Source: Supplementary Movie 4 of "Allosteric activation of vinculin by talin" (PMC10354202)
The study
The authors combine simulations, single-molecule force measurements, assays with purified proteins and cell imaging to ask how vinculin and talin regulate each other. Vinculin's tail can bind actin but is normally packed against its head. They designed two mutants with charged residues changed to alanine, intended to loosen this contact: 4M (K944A, R945A, D1013A, E1015A) and 5M (the same plus E986A).

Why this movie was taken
It belongs to a series in which actin polymerises with vinculin variants and different amounts of talin VBS1, a vinculin-binding fragment. There are no cells. Each panel contains 0.6 µM rabbit muscle actin, partly labelled with Alexa 647 (shown cyan), 2 µM VBS1 and 350 nM full-length human vinculin: wild type (WT, left), 4M (V4M, middle) or 5M (V5M, right). Vinculin and VBS1 are not labelled. TIRF microscopy shows actin near the glass. The printed clock runs 00:00 to 14:55, apparently min:s, about 5 s per frame (the methods say 15 s). The scale bar's length is not given.

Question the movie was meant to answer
With 2 µM VBS1 present, how do actin filaments assemble and become arranged over time with each vinculin variant?

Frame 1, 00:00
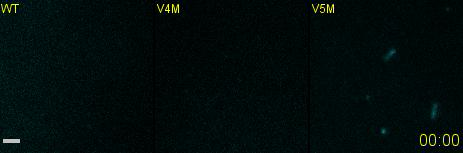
This is a purified system in which actin monomers assemble into filaments while vinculin, if it opens, can act on them. At 0.6 µM, actin lies above the critical concentration usually reported for barbed-end growth, but forming the first stable nuclei is slow, so a lag is expected before filaments elongate. In resting vinculin the head masks the tail. In related work, talin's VBS1 lets full-length vinculin bind filaments and crosslink them into bundles (PMC7682986), and the 4M and 5M substitutions are meant to loosen the head's grip further. With VBS1 held at 2 µM, the comparison asks how readily each variant opens enough to reorganise actin.

With WT and V4M, no filament lies in the thin layer near the glass, and only a faint haze remains, so actin there is unpolymerised or its filaments are still above the layer. With V5M, actin has already gathered into two short, dim rods and a few spots. The rods are probably single filaments, but optics blur their thickness and vinculin is unlabelled. A different delay between mixing and imaging, or preformed aggregates, could also explain this head start, so one frame cannot credit the mutation.

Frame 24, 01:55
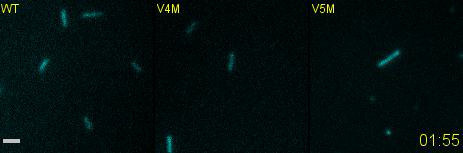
Actin has passed its nucleation lag in all three mixtures, and with V5M two filaments have just joined side by side. A mobile V5M rod swings down onto the persistent one, comes up to its end at 01:40 and stays close at 01:50. By 01:55 it is gone, and the persistent rod carries twice as much label per length while hardly longer. Lateral zippering explains that best, as opened tails holding two filaments together would produce it; merely settling closer to the glass would not make the partner disappear. With unlabelled vinculin, the link itself is unseen.

Before this the V5M rod lengthens from about 0.9 to 1.7 scale bars by 01:50, probably by monomer addition, mainly at barbed ends. The fixed spots never elongate and may be stuck aggregates.

With WT, short rods come and go from 00:10, and five are in view by 01:55. A V4M rod grazes the layer at 00:50 and others follow from 01:40. Such rods probably grow in solution and drift in, so V5M's head start looks small. None of the WT or V4M rods has joined.

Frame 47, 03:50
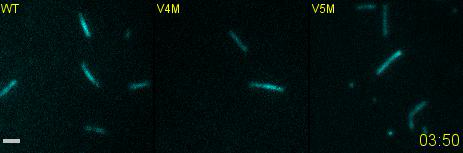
Actin filaments still elongate, and now WT and V4M filaments also join, so pairing is not peculiar to V5M. With WT, an upper rod brightens by about 60% at 02:30 without lengthening as a close neighbour disappears. Two dimmer WT rods touch at changing angles from 02:25, form a V at 02:40 and lie as one brighter rod by 02:45. That is zippering, so 2 µM VBS1 may already open enough WT vinculin to hold two filaments.

With V4M, two rods of about one scale bar meet at 03:10 and by 03:20 form one straight rod almost two bars long and no brighter, so they joined nearly end to end. At 03:30 a fork appears on it, probably a short neighbour seen just before, and by 03:35 this has become a single rod with a bright middle, as side-by-side overlap would give.

The paired V5M rod keeps its doubled brightness and lengthens past two scale bars, so that bond lasts. V5M's hooked filament could be one bent filament or two in contact. Height above the glass also alters brightness, but the changes coincide with partners vanishing. Crowding could help filaments align, and vinculin is unseen.

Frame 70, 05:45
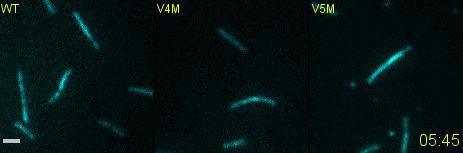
Actin keeps elongating with all three vinculins, and the V5M pair now takes on a third partner. A thin V5M filament touches the persistent rod at 04:15, standing off its side as a V. By 04:20 it has gone and the rod carries about 40% more label per length at unchanged length. After the earlier doubling, this step fits three filaments side by side, with contact and outcome caught five seconds apart. At 04:45 the rod gains a dim tip of about half a scale bar in one step, passing three bars. Two short filaments lay near that tip at 04:40, so one probably bound with its end protruding.

With V4M, the joined filament stays together, swivelling and bowing without splaying. A brighter centre and dimmer ends support staggered overlap, while the easy bending argues for very few filaments.

With WT, lingering filaments grow from about one and a half to over two scale bars. One keeps a bright part and gains a dimmer end, as a pair would if one partner outgrew the other. Two others come almost parallel around 05:25 yet are clearly apart by 05:45, so closeness alone does not lock filaments, though actual contact is uncertain.

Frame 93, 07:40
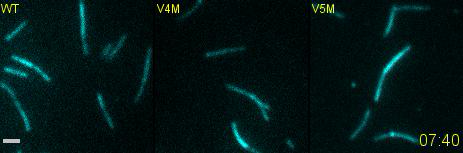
Actin filaments meet often with every vinculin, and some contacts mature into side-by-side pairs with both mutants. With V4M, two dim filaments near the field's edge lie apart at 07:10, form a V at 07:15 and are one rod about twice as bright by 07:20, which stays closed through 07:40. This is rapid zippering. The older joined V4M filament meets one of these end to end around 07:00 and lets go, then opens into a fork at 07:40, probably its own filaments fraying. So V4M shows a firm bond and a loose one together.

With V5M, two filaments cross at 06:40, and by 06:50 one brighter rod remains, so they probably zippered. Another filament settles across a fixed spot by 06:25 and pivots there; if the spot is an aggregate, it can evidently tether actin. The persistent rod passes three and a half scale bars and bends sharply near its middle at 07:40, perhaps where one of its bundled filaments ends.

With WT, more filaments come into view, many two to three scale bars long. A short one touches a longer one's tip around 07:00 and is separate by 07:40. WT contacts in this interval release, but earlier WT pairing forbids a simple ranking.

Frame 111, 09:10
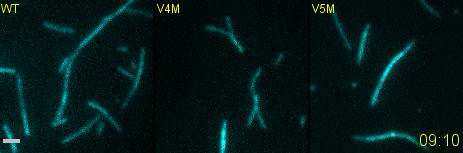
Filament encounters end differently in the three mixtures, most durably with the mutants. The arm of the pinned V5M filament jumps from about one scale bar to about two and a half between 07:50 and 07:55 as a neighbour two bars long disappears. Monomer addition extended V5M filaments by only some 0.02–0.04 bars per frame, so a filament was captured. From 08:00 the arm beside the fixed spot carries well over its former label across roughly one bar and keeps it to 09:10. The partners therefore overlap side by side rather than meeting end to end. The persistent V5M rod passes four scale bars, its kink relaxing into a curve, while another neighbour leans on it at 08:25–08:30 without zippering.

With V4M, the fork opens and closes every five to twenty seconds, closed at 08:05, open at 08:20, closed at 08:25 and open again by 08:40. Its crosslinks must be few and short-lived. The pair at the field's edge stays closed, and an upper filament forms a Y by 09:05.

With WT, a short filament closes onto its longer neighbour by 07:55 but is off again by 08:00, so that bond lasted seconds. Growing WT filaments increasingly cross as loose contacts.

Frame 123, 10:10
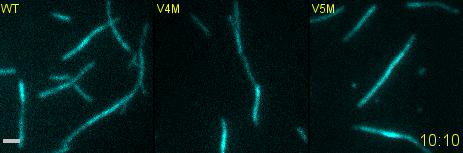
Actin filaments keep pairing side by side with all three vinculins, and the assemblies grow longer. With V5M, a short filament stands across the pinned one at 09:50. By 09:55 it is gone and the stretch around the fixed spot is clearly brighter, remaining so to 10:10. Zippering within five seconds fits, though the alignment itself fell between frames. A second V5M filament touches its neighbour's tip at 10:00–10:05 but rotates away by 10:10, so tip contact alone does not hold.

With V4M, the upper Y closes and, between 09:35 and 09:40, links to the forked pair below. The combined structure moves as one through 10:10, and no bright overlap marks the new link, so an end-to-end or very short contact is likely. Its lower fork closes, opens and closes again, and the segment brightens each time it closes. That supports filaments held by weak, reversible crosslinks.

With WT, the long composite comes apart by 09:20, but a side filament swings about its contact on a longer one as if hinged. From 10:00 another filament carries a bright end, probably a short paired neighbour. VBS1 may open enough WT vinculin for this. In the series' actin-only movie filaments cross and part without keeping their places, so crowding alone is a weaker explanation.

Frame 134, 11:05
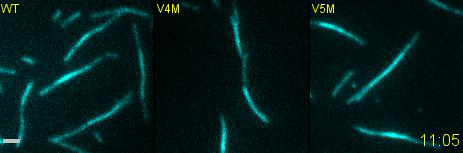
Short actin filaments are being zippered onto longer ones with every vinculin, and the alignment can now be followed with WT. A short WT filament lies across a longer one from 10:20 to 10:50. Its arms begin to fold in by 10:55 and are flat by 11:00, leaving one filament with a bright middle. A crosslink at the crossing that lets further tails engage would explain this. In related work, VBS1-activated vinculin zippered filaments in the same way at about 38 µm per minute (PMC7682986), fast enough to finish between frames. Other WT contacts still release, and the long filament parts from its neighbour by 11:05.

With V4M, a side filament stands off the linked structure from 10:20, then folds against it by 10:50. The lower fork opens and closes repeatedly, so its crosslinks remain reversible. By 11:05 two bright paired stretches flank a dim, probably single-filament, link.

With V5M, the pinned filament keeps its bright middle, supporting stable pairing. The oblique filament, which had briefly touched its neighbour's tip, lies along it from 10:20, and a bright overlap persists, so this second meeting held. These remain bundles of a few filaments, and no variant clearly leads.

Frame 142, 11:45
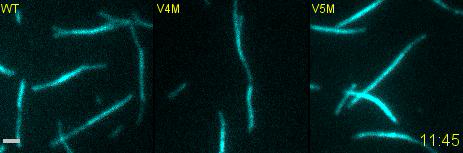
Filament association now reaches larger assemblies with V5M. By 11:40 a bright filament meets the side of a paired one at an angle, and at 11:45 a much brighter, curved one lies across the persistent rod and a short neighbour. It was absent at 11:40, so it did not grow here. It carries at least five times the label per length of a single V5M filament, too much for height alone to explain easily, so it is probably a bundle formed in solution. It has only crossed the others, so binding is unproven. The short neighbour reaches the fixed spot by 11:35 and may be tethered there.

With V4M, the linked structure bends sharply at its junction yet holds. Its lower fork is open at 11:15 and 11:30–11:35 and closed at 11:25 and 11:40, again fitting weak crosslinks that break and re-form.

With WT, the recently zippered filament keeps its bright middle, but it splits towards one end at 11:20 and bulges open at 11:35 before closing, so that pairing is partly reversible. Other WT filaments meet and separate repeatedly, remaining mostly loose crossings. One bright V5M arrival cannot establish stronger bundling.

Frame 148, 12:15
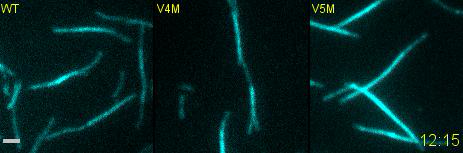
Actin with V5M is now joined into a small network rather than isolated pairs. The bright arrival stays across the persistent rod for the full 30 s while thinner filaments keep moving, so it is probably bound, though adhesion to the glass could also hold it. Its far part appears by 11:50, too fast for growth, as it settles near the pinned filament, where its end then remains. Between these anchors it still flexes, straight at 11:55, bowed at 12:00 and straight again from 12:05, so it is held at points rather than stuck along its length. The short neighbour swings about the arrival's other end, suggesting a flexible link there or at the fixed spot. The steep crossings do not zipper. Angle alone may not forbid it, since VBS1-activated vinculin has zippered filaments beyond 60 degrees (PMC7682986); filaments tethered at several points may simply be unable to rotate.

With V4M, the lower fork still opens and closes, and the upper end splays at 12:05 but closes by 12:10.

With WT, the zippered filament frays again at 12:00, then recloses, so its pairing remains reversible. Short filaments gather beside another WT filament at 12:05 and 12:15, without lasting alignment.

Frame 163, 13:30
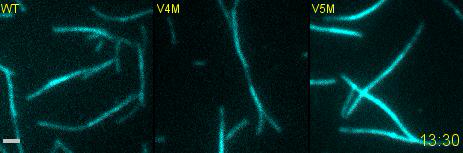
Actin is becoming a loosely jointed network with all three vinculins, and much of its linkage still breaks and re-forms. With V5M, the bright arrival stays across the persistent rod at a steep angle for the full 75 s, strengthening the case for a bound junction, though glass adhesion could also hold it. A thin side filament swings about its base there. Its tip meets the rod's at 12:30, parts by 12:50 and lies alongside again at 13:30 without fully zippering. The older oblique V5M contact opens by 12:45, so V5M links are also reversible.

With V4M, both ends splay and close repeatedly while the middle stays joined, probably because many crosslinks there act together whereas ends can peel. The pair at the field's edge stays closed.

With WT, the short filaments seen beside another one are gone by 12:30, when it carries a longer bright stretch, so some probably aligned. On the zippered WT filament a side filament hinges out at 13:00, lies against it at 13:20 and parts again at 13:25. WT therefore does not lag in forming contacts, but many fail to hold, and V5M keeps the brightest assembly.

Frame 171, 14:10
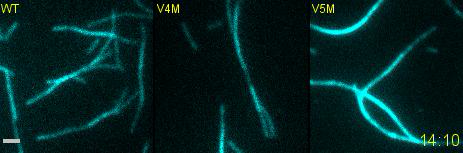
Actin with V5M is now consolidating from loose contacts into bound loops and bundles. The side filament folds against the persistent rod's lower end by 13:35. At 13:40 that end meets the free tip of the pinned filament at a sharp angle, and by 13:45 the two run smoothly into each other, closing a loop with the steep arrival. The loop keeps its shape through 14:10. A bend this tight need not exclude bundles, since vinculin-crosslinked bundles are flexible and can buckle (PMC7682986), but a bend that no longer fluctuates suggests crosslinks or glass adhesion holding both ends. Two other V5M filaments touch near their ends at 13:35 and form one continuous, brighter curve by 13:40, which also lasts. At 14:10 another filament has just lined up with the arrival's free arm.

With V4M, the ends still splay and close, and the middle also opens briefly at 13:45, so even long overlaps can part. The pair at the field's edge remains closed.

WT filaments gather into a denser tangle of shifting crossings, although the zippered filament keeps its bright middle.

V5M now appears to hold actin most stably, though this is one field per variant and vinculin is unseen.

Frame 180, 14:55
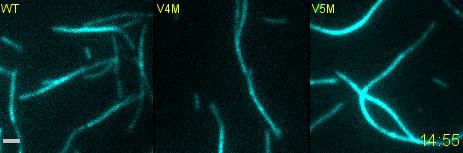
Actin with V5M ends the movie in its most persistent arrangement. Over the last minute about 73% of V5M's filament area stays in place, against 42% with V4M and 31% with WT. The loop and the joined curve both hold their shape to 14:55, as many crosslinks acting together would allow. The persistent rod's long free arm and the arrival's short one still swing from the junction, so the whole assembly is not glued to the glass, although the loop itself could be. The filament that had lined up with the short arm has parted by 14:15 and only comes near it again, so that contact did not lock.

WT filaments also align. A crossing filament folds onto its longer neighbour by 14:20, keeping a bright middle although its tip splays again by 14:50. A second swings against the uppermost filament, leaving one bright, straight stretch by 14:50.

With V4M, the lower fork opens widely at 14:20 and closes by 14:40, while the upper end also splays. Only the edge pair, closed since 07:20, holds throughout.

All three mixtures therefore permit pairing; the clearest difference is how long it lasts, probably reflecting crosslink number, which unlabelled vinculin and single fields cannot prove.

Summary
Actin monomers nucleate and elongate into filaments, and vinculin whose tail is released from its head can crosslink them. In other work, VBS1 lets full-length vinculin bind and bundle filaments (PMC7682986). Here, V5M already shows short rods at 00:00, while WT rods appear from 00:10 and V4M rods from 00:50. Because filaments drift into the TIRF layer, these times do not measure nucleation.

Filaments lengthen and soon pair in all three mixtures. V5M's persistent rod doubles its label per length at 01:55 and reaches about three times the single-filament level at 04:20, each time as a neighbour vanishes. WT filaments zipper by 02:30–02:45, and V4M filaments by 03:35 and again at 07:20. Many later links fray and re-form, as expected for weak crosslinks. From 11:45 V5M gains a bright arrival, probably a bundle formed in solution, by 13:40 a joined curve and by 13:45 a loop, which last to 14:55. WT ends as a shifting tangle with some paired stretches, and V4M as linked filaments with splaying ends beside one stable pair.

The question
With 2 µM VBS1, actin assembles with every variant, first as separate short filaments, then within minutes as pairs (01:55–03:35), then as reversible links (08:20, 10:10) and larger arrangements (12:15, 14:55). V5M ends with the brightest and most persistent structures: about 73% of its filament area stays in place over the last minute, against 42% with V4M and 31% with WT. The rest of the series supports a vinculin effect. In the actin-only movie almost nothing stays in place for a minute. The WT figure is about 6% without VBS1 (there with 500 nM vinculin), 25% at 1 µM and 61% at 4 µM, as expected if VBS1 opens WT vinculin dose by dose. V5M is near 70% even without VBS1, while V4M shows no clear trend. The last movie's V5M panel is this same recording, so it is not a repeat. Single fields, unlabelled vinculin, possible glass adhesion and differing start states still limit how much can be credited to the mutation.

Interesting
First, paired ends fray and reclose, most clearly at V4M's lower fork, which opens and closes every five to twenty seconds (closed 08:05, open 08:20, closed 08:25). Individual crosslinks may break within seconds while a longer overlap holds. I am confident of the reversibility, less so that vinculin sets its rate. Labelled vinculin, a crosslinking-deficient tail mutant and opening times measured against overlap length would test this.

Second, V5M actin stays bent in a closed loop from 13:45 to 14:55. Crosslinking may pay the cost of bending, and vinculin bundles are flexible (PMC7682986), but glass adhesion could also hold the loop. My confidence is high for the loop, low for the cause. Repeating this on differently passivated glass, with labelled V5M, would separate them.

Third, growth of bundles is stepwise. V5M's persistent rod brightens in whole-filament steps, and the pinned V5M filament's arm jumps between 07:50 and 07:55, too fast for monomer addition, leaving a brighter overlap from 08:00. Capture of whole filaments followed by zippering explains this well; settling toward the glass is less likely because partners vanish at each step. Filaments of two colours, with and without vinculin, would confirm it and show how far partners slide.

